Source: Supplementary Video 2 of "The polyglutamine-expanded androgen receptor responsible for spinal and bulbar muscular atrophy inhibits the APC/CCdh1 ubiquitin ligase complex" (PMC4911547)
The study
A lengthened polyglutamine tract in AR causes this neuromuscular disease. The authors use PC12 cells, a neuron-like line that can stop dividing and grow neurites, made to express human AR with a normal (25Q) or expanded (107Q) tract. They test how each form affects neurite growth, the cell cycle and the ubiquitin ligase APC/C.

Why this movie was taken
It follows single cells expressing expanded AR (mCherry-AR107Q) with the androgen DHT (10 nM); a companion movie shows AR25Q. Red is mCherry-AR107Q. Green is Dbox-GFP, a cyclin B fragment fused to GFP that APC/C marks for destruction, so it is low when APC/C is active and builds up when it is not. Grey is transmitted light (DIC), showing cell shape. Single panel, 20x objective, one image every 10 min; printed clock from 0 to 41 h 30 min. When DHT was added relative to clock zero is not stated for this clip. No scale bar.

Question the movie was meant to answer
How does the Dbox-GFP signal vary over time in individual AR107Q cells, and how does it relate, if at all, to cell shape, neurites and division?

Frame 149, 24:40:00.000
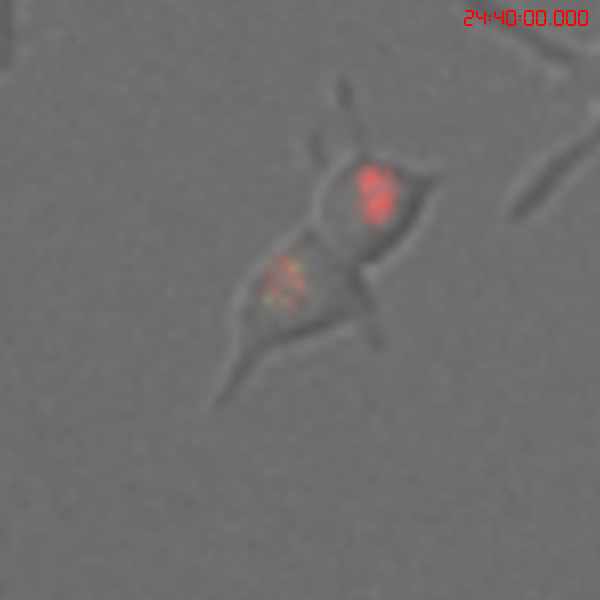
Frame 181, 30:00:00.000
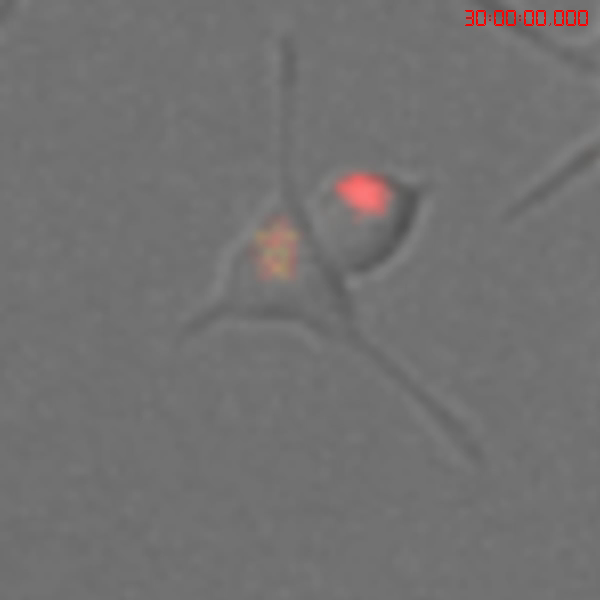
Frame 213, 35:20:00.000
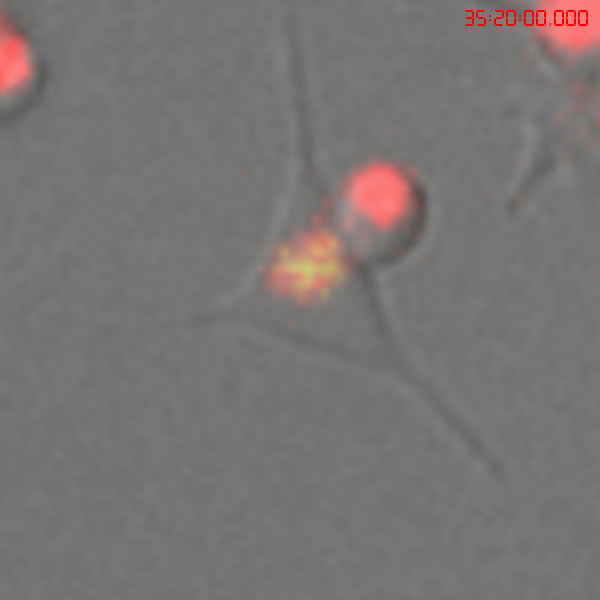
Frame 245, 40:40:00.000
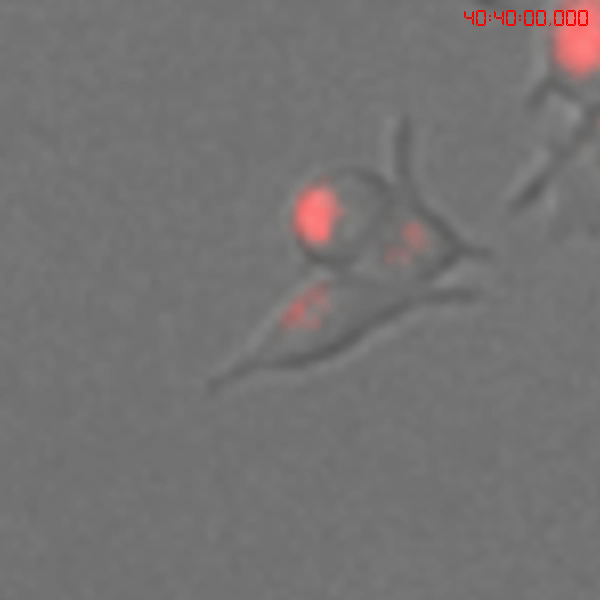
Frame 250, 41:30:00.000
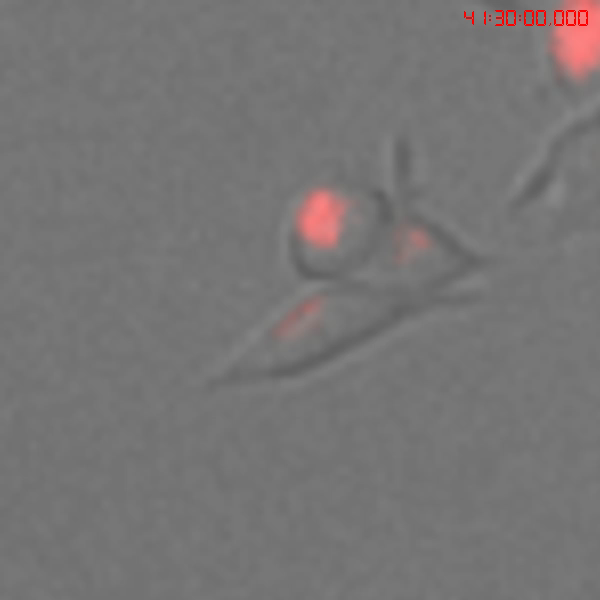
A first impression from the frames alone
Long, hours-old neurites belong to a cell in S/G2 and are withdrawn within about ten minutes at mitotic entry. Seen: the sister grows processes of about two cell diameters or more over many hours while Dbox-GFP is present. At 35:30 its body is rounding with the neurites still out. By 35:40 they are gone, and by 36:00 there are two daughters without reporter. Established: neuron-like differentiation usually goes with cell-cycle exit and active APC/C-Cdh1. Inference: neurite length and persistence do not report exit here. The outgrowth program and the cell cycle can run together, and scoring neurites at a fixed time would misclassify this cell as differentiated.

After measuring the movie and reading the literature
A cell with long neurites rounds and divides
One neuron-like cell carrying the disease form of the androgen receptor grew long processes for hours, lost them within about ten minutes and then divided, which the source paper already reports and illustrates with this same cell.

The observation is real, in one cell. The flatter of two sister AR107Q cells begins to show weak, intermittent Dbox-GFP at about 24-25 h. Over the next ten hours it lengthens two main processes and a shorter third. Just before division the main two are about 190-200 px long, roughly 1.8-1.9 times the rounded cell's diameter (by eye; one leaves the frame earlier). At 35:30 the processes are out, at 35:40 the cell is a bare sphere, and at 36:00 there are two cells. Line contrast falls from -7.4 and -10.5 to -0.9 and -1.0 in that interval, against -0.7 for blank field. The bright-red round sister survives beside the new pair, so identity is not in doubt.

The interpretation is partly supported. Division shows that this cell had not left the cycle. 'S/G2' through the whole outgrowth is untested: there is no replication marker, and the paper argues that mutant AR itself lowers APC/C activity, so reporter presence is not a clean phase marker. What drives the withdrawal, and whether the processes hold microtubules, is also untested.

The speed resembles ordinary mitotic rounding. In 2 of 2 first divisions, one per movie, short processes vanish between frames 37 and 38, and adherent cells are known to retract and round before dividing. But those processes were short, so a special collapse of long neurites is not excluded. The one followed AR25Q cell keeps neurites to the end and makes no green after frame 40. That agrees with the paper's contrast, at one cell each. Against simple readings, the AR25Q soma once looks round without dividing, and the measured reporter peak precedes retraction by about 2.7 h, though it is unstable.

None of this is new. The abstract states that mutant AR gives enhanced neurite outgrowth 'typically followed by rapid neurite retraction and mitotic entry'. The Results describe reporter waves during neurite growth, then retraction and division in the same cells, citing this movie. Fig. 5E displays this same cell before and after division.

What remains is a caution: fixed-time neurite scoring, as in Fig. 1E, can include cells that will divide. It follows from the paper's own claim, and its size needs many tracked cells. I score it as already in the source paper, with low interest.

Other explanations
1. The rounded neighbour divided instead. Rejected: the bright-red round cell persists beside the two new cells (frames 214-219). About 1%.

2. Focus or display loss. Rejected: neighbours stay visible in frames 215-217, and the contrast stays at blank level to frame 221. About 1%.

3. Passive retraction fibres. Against: they lengthen for hours before any rounding, and none is left after it. No microtubule label, so not excluded. About 10%.

4. A distinct APC/C-driven neurite collapse that leads into mitosis (the paper's model). Not excluded: no long-neurite control division was available. Against: 2 of 2 first divisions lose short processes equally fast, one in AR25Q and one in AR107Q before visible red signal. About 20%.

A measurement against a rounding-only account: the AR25Q cell's soma looks rounded at 34:10 with thin processes still out and it does not divide (frame 206), so a compact soma alone does not mean mitosis.

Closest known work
PMC4911547 (source, opened): same cell, same sequence, same linkage. It differs only in attributing retraction to reduced APC/C activity. Left as new: nothing observational, only a scoring caution.

PMC6122981 (opened): HeLa and U2OS cells remodel adhesions in G2, then retract and round for mitosis under CDK1/cyclin control. Same rounding step; no neurites.

PMC7521479, PMC10104879 (abstracts only): mitotic rounding and reduced adhesion, not neurite-specific.

PMC5249142 (abstract only): late-dividing retinal precursors entering neuronal lineages; a lead, not opened.

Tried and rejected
Automatic geodesic neurite length: segmentation merged background and neighbours, unused. Fibres left after rounding: none above blank level. Reporter peak against retraction: measured peak 32:50, about 2.7 h early, but unstable between frames and thresholds, so not used to contradict the paper. Late green in AR25Q by the same test that finds it in AR107Q: none after frame 40. Six searches on neurites, cycle exit or dividing neuron-like cells found no closer paper by title or opening.

